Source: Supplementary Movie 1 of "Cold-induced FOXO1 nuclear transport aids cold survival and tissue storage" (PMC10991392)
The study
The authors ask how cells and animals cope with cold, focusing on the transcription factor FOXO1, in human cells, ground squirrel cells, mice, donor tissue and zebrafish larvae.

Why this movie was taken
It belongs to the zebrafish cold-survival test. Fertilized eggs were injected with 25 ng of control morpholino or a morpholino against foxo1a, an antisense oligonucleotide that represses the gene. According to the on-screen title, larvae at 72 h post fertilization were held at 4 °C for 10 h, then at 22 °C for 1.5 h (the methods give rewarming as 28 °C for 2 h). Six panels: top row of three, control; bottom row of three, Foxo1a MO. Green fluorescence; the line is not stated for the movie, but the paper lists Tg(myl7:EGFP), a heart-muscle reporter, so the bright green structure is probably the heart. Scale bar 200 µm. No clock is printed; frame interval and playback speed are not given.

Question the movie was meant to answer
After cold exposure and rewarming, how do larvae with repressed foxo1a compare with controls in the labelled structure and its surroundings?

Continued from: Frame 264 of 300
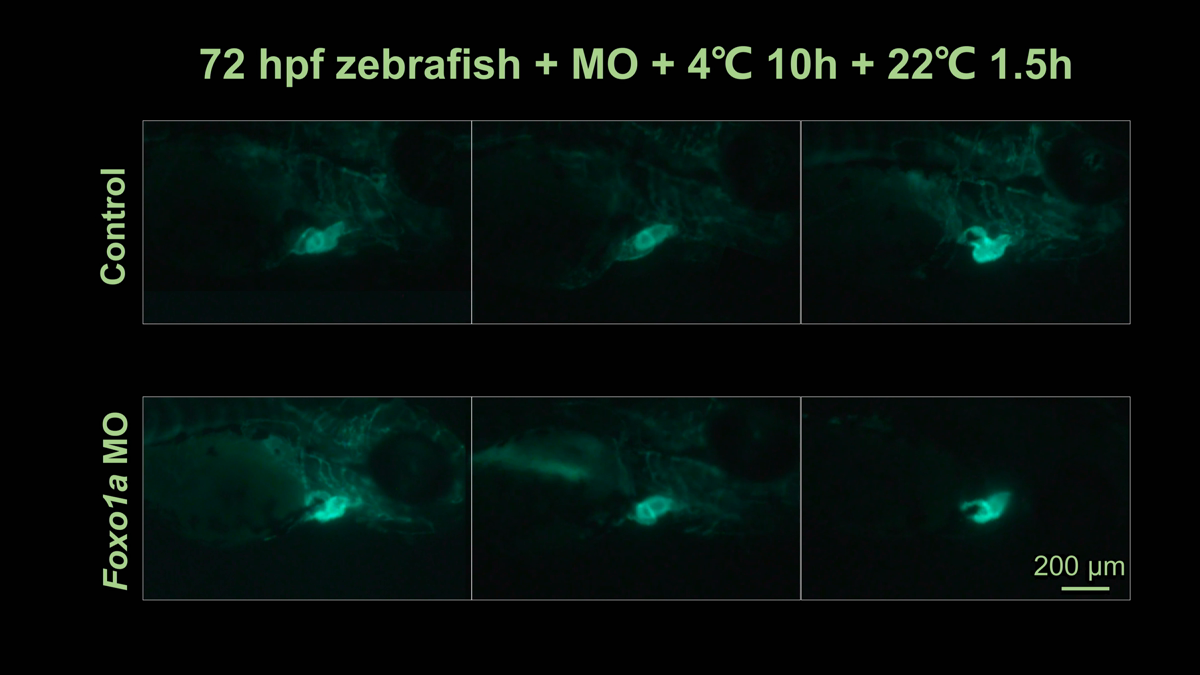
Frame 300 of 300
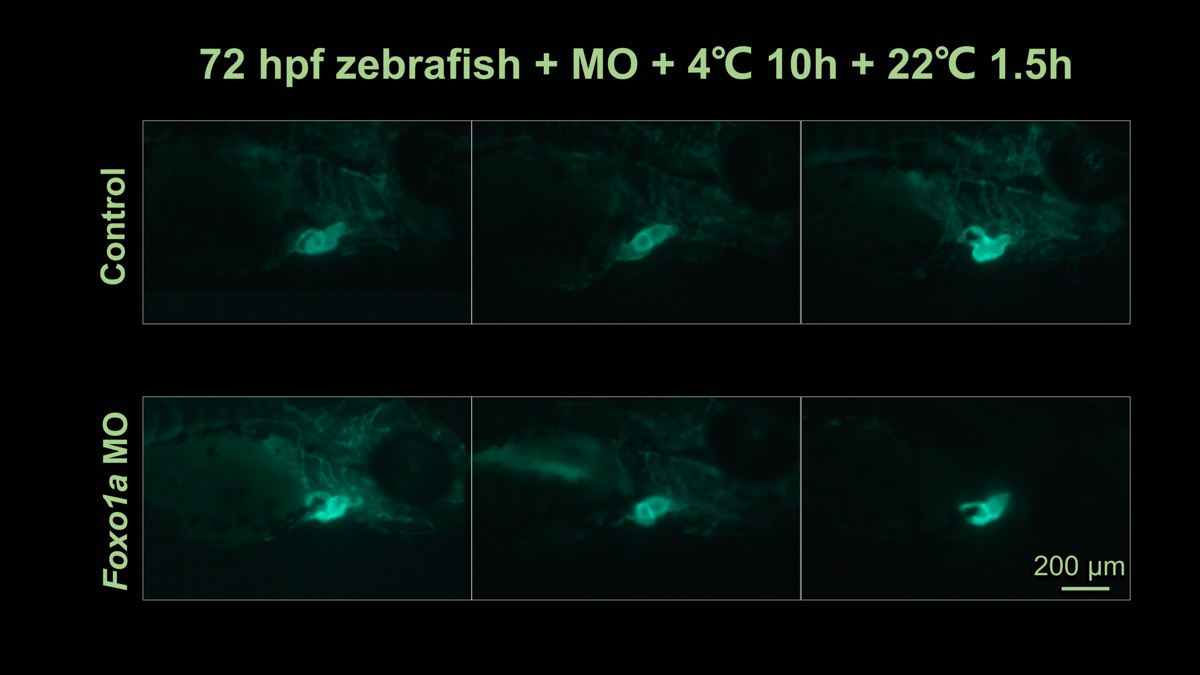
The hearts end the recording still beating, with no late recovery or failure in either group. In the third foxo1a-morpholino larva, the curved wall has just widened again around a clearer dim interior and lost much of its notching, the brief phase that has recurred about every ten to eleven frames. Its cardiomyocytes are therefore probably still cycling calcium. The tapered part's tip barely moves as the chamber widens.

The first control heart has just opened into its rounder ring, and the third control's compact part is in its filled phase. The second control and the first and second foxo1a hearts also go through about three more beats. The walls still travel about 7 to 13 µm in the controls and 3 to 5 µm in the foxo1a larvae, so the smaller strokes seen earlier have not caught up.

All six hearts keep their label and general size, and the strands around the arches persist. At this stage after cold, foxo1a repression causes no obvious loss of heart structure and does not stop the beat in any of these three larvae, but their contractions look weaker. Effects on output or later survival remain possible.

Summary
The larval heart pumps when an inflow pacemaker triggers cardiomyocyte calcium release and shortening, and calcium reuptake lets the chambers refill. Cold slows these channels and pumps, so the movie samples function after chilling and rewarming. All six hearts are labelled, compact and beating from the first frames to the last.

Each larva keeps its own regular rhythm: about 10.3, 10.9 and 9.1 frames per beat in the first to third controls, and 11.9, 10.7 and 10.6 in the foxo1a-morpholino larvae. The third control completes a full beat within frames 1 to 7, its compact part emptying as the thin arch fills and then reversing. No rhythm stops, and no stroke grows or fades. The third foxo1a heart also slides about 55 µm toward the belly and yolk, which is drift and not a change in resting shape. Times in seconds are unknown.

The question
The movie answers partly. Foxo1a repression does not stop the heart or visibly collapse it in these larvae. It goes with smaller strokes: the most mobile parts of the wall travel about 7, 14 and 11 µm per beat in controls, but about 3, 4 and 5 µm in foxo1a larvae. Image sharpness is similar in the two groups, so blur alone does not explain this; orientation might. Rates overlap, with foxo1a hearts slower on average if all panels play at the same speed. Fine strands persist around the arches in all three controls and two foxo1a larvae. Three larvae per group is few, there is no image before cold or without cold, and blood flow, fluid around the heart and survival cannot be judged.

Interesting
Foxo1a hearts keep a regular rhythm with a small stroke. Pacemaking may recover from cold better than contractile force, perhaps because damaged muscle lacks energy or calcium reserve. In mice, loss of FoxO1 from heart muscle enlarges injury after ischaemia and reperfusion (PMC11282193), so poorer protection is plausible. Confidence in the smaller wall movement is moderate to high, in its cause low. Timed imaging of chamber volume and calcium before cold and after rewarming, with uncooled morphants, would separate cold injury from a developmental effect of the morpholino.

In the first and second controls the wall moves more near the yolk than at the head end, as in the third foxo1a heart. Its quiet tapered part therefore needs no conduction fault; it may be outflow tissue or seen edge-on.

Five larvae show vessel-like strands, but the third foxo1a larva does not. A different line or exposure seems more likely than vessel loss, since its background is also dark. Equal exposure and an endothelial marker would decide.

